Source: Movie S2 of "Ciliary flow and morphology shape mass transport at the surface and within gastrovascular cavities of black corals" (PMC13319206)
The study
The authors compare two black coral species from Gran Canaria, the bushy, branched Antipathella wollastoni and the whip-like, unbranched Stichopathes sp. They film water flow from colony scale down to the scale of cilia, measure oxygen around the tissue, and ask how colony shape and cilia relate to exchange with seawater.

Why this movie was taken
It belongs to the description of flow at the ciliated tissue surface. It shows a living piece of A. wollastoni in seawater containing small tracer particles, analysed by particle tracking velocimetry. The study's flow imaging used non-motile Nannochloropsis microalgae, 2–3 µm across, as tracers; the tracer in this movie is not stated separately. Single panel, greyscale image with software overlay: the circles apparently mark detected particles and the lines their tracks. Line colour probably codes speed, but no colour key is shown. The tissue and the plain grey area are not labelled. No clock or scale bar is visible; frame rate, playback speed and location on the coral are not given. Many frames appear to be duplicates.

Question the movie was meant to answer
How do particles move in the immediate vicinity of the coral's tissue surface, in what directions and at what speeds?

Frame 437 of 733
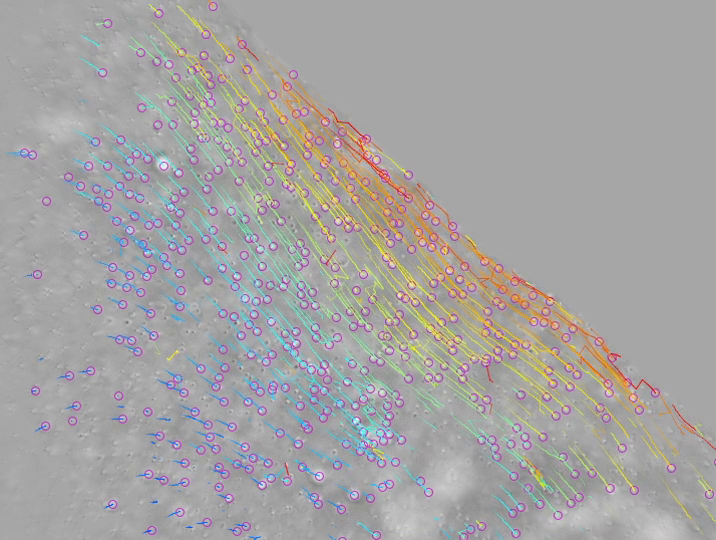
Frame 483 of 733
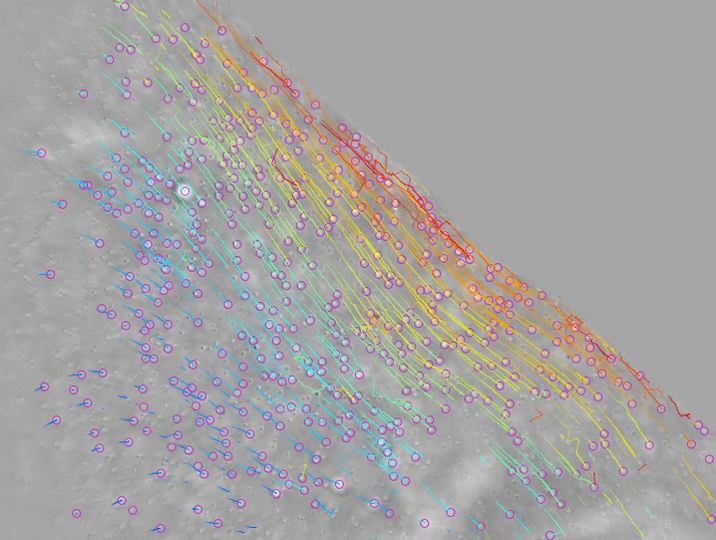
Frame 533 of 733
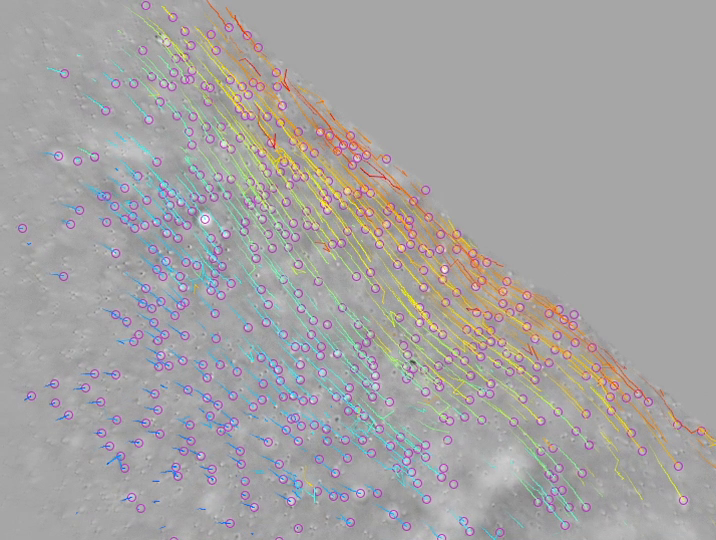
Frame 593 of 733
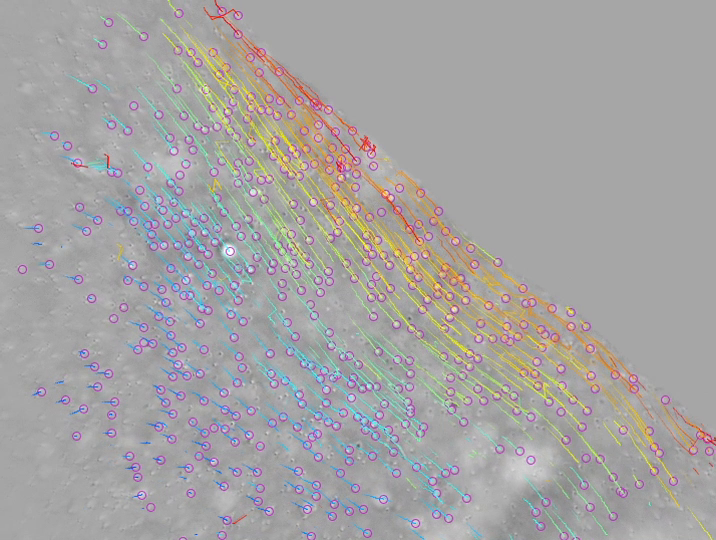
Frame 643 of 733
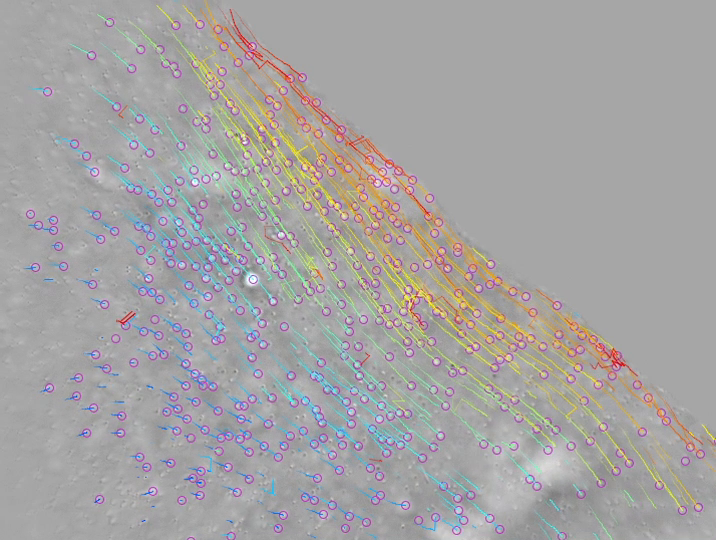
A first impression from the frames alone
A large pale, out-of-focus body moves toward the coral across the in-focus outward-slanting layers. Seen: a diffuse pale body far out in the upstream water near frame 419 moves steadily inward until it lies among the mid-stream tracks by frame 733. Its path runs mostly toward the tissue. Over nearly the same frames, the sharp bright particle runs along the margin and slants slightly away. By eye the two headings differ by roughly 30 degrees, and their paths converge. Inference: water at the pale body's depth flows differently from water in the focal plane, with inflow at one level and along-surface or outward flow at another. This would be direct evidence for the out-of-plane circulation that the notes could only infer from convergence. It matters because the coral could draw in water at a depth the tracking does not sample. A soft aggregate drifting or sinking along its own path, or local tissue geometry, could also explain it.

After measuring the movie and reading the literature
Blurred body crosses sharp particle flow toward coral
In one movie of water beside a black coral's ciliated surface, one large blurred body moves toward the tissue across the paths of the sharp tracked particles, perhaps because water flows differently at another depth, which was not tested.

Depth itself was never measured. There is no focal series and no cilia-arrest control for this movie, and the one other usable movie, S5, shows no difference between sharp and blurred dark particles in 9 of 9 bins. What follows concerns one body in one movie.

Beside the black coral's ciliated margin, sharp particles enter slowly from the left, turn, and run down along the tissue. A large pale, blurred body enters the same picture but does not turn with them. With the overlay masked it forms one continuous stripe from about frame 330 to 733, shedding a faint strand near frame 520. It holds about 18-22 degrees below horizontal. At frame 429 it agrees with the few sharp tracks nearby. In 11 of 12 windows it heads closer to the tissue than all sharp tracks within 30 pixels; by frame 645 the difference is about 40 degrees. In frames 597-693 it approaches the tissue while the in-focus flow moves slightly away. The first reader's observation is confirmed; the roughly 30-degree estimate is fair.

Artificial blobs riding the sharp flow under the real mask were read 1-9 degrees too steep, the opposite of this effect. One check went against me: small-window correlation on the body gave scattered headings, one of eight steeper than the sharp flow, and lower speeds.

Is the body typical? Partly. Coarse blurred texture is turned toward the tissue in 22 of 27 tiles against a synthetic control, typically by about 10 degrees. Of blurred blobs, 55 of 94 bright and 47 of 96 dark are turned by more than 10 degrees, very few the other way. But the long tracks showing it cluster near large bright bodies at the bottom: 17 of 18 there, 8 of 20 elsewhere, and only 1 of 6 dark ones elsewhere. A general layer of inflow is therefore not shown.

The likeliest reading, at about 55%, is that the body sits at another depth where the flow differs. The paper's light microscopy used a shallow taped slide with tissue near glass, so confinement could cause this as readily as the coral's own circulation; the set-up of this movie is not stated. A soft mucus-like object that does not follow its water is the main rival, at about 30%.

The paper uses Movie S2 for near-surface acceleration, and warns only generally of out-of-plane components. Flow toward and away from coral under cilia is known in Porites. What remains is modest: a caution against reading this movie as a flat flow.

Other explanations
1. A large soft object (mucus, linked aggregate) not following its local water, or blurred tissue for the bottom bodies: about 30%. For: the body sheds a strand; the strongest shifts, 17 of 18 long tracks, cluster near the large bottom bodies. Against: coarse texture above y=420 is also shifted in 17 of 20 tiles.
2. Slide-chamber recirculation or confinement instead of natural coral circulation: not exclusive of the best explanation but a cause within it; I cannot separate the two.
3. Overlay masking, background subtraction or averaging: about 8%. Against: synthetic bias -0.05 deg, artificial blobs tracked too steep. For: small-window correlation is inconsistent, and the blob tracker lacks its own synthetic control.
4. Self-propelled organism: about 4%. Smooth path; no body plan or stroke resolved.
5. Sinking: about 3%. It changes depth but need not turn the in-plane heading if the slide is horizontal (inference).
6. Change of flow with time: disfavoured, since simultaneous sharp tracks around the body stay at 50-55 deg from f573.

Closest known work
Nearest opened: PMC7200650 (keyword passages; Porites lutea). Same: cilia make flow toward and away from a coral surface, with the velocity component plotted. Differs: light-sheet plane, another coral, no comparison of depths in the passages read. Left as new: one body in one black coral movie crossing the in-focus flow, with a modest shift of blurred texture.
PMC13319206 (source, opened): same movie, general out-of-plane caution only.
PMC10038146 (opened, keyword passages; gorgonians): out-of-plane jets in simulated ambient flow; not ciliary.
PMC12779159 and PMC12377810: abstract openings only; 3D airway ciliary transport model, and inflow to pulsating corals.
Eddies from nearby glass walls are background knowledge; my search found no such paper.

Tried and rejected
Mistaken identity of the body: disfavoured by the kymograph. Mask and gradient bias: no bias in synthetic texture or artificial blobs. Change with time: disfavoured. Small-window correlation on the body: inconsistent, kept as evidence against; leakage of sharp texture is my inference for why. Movie S5 as a repeat: first script gave no output, second showed no shift. Not run: a synthetic control for the blob tracker of a check. Physical units not assigned.

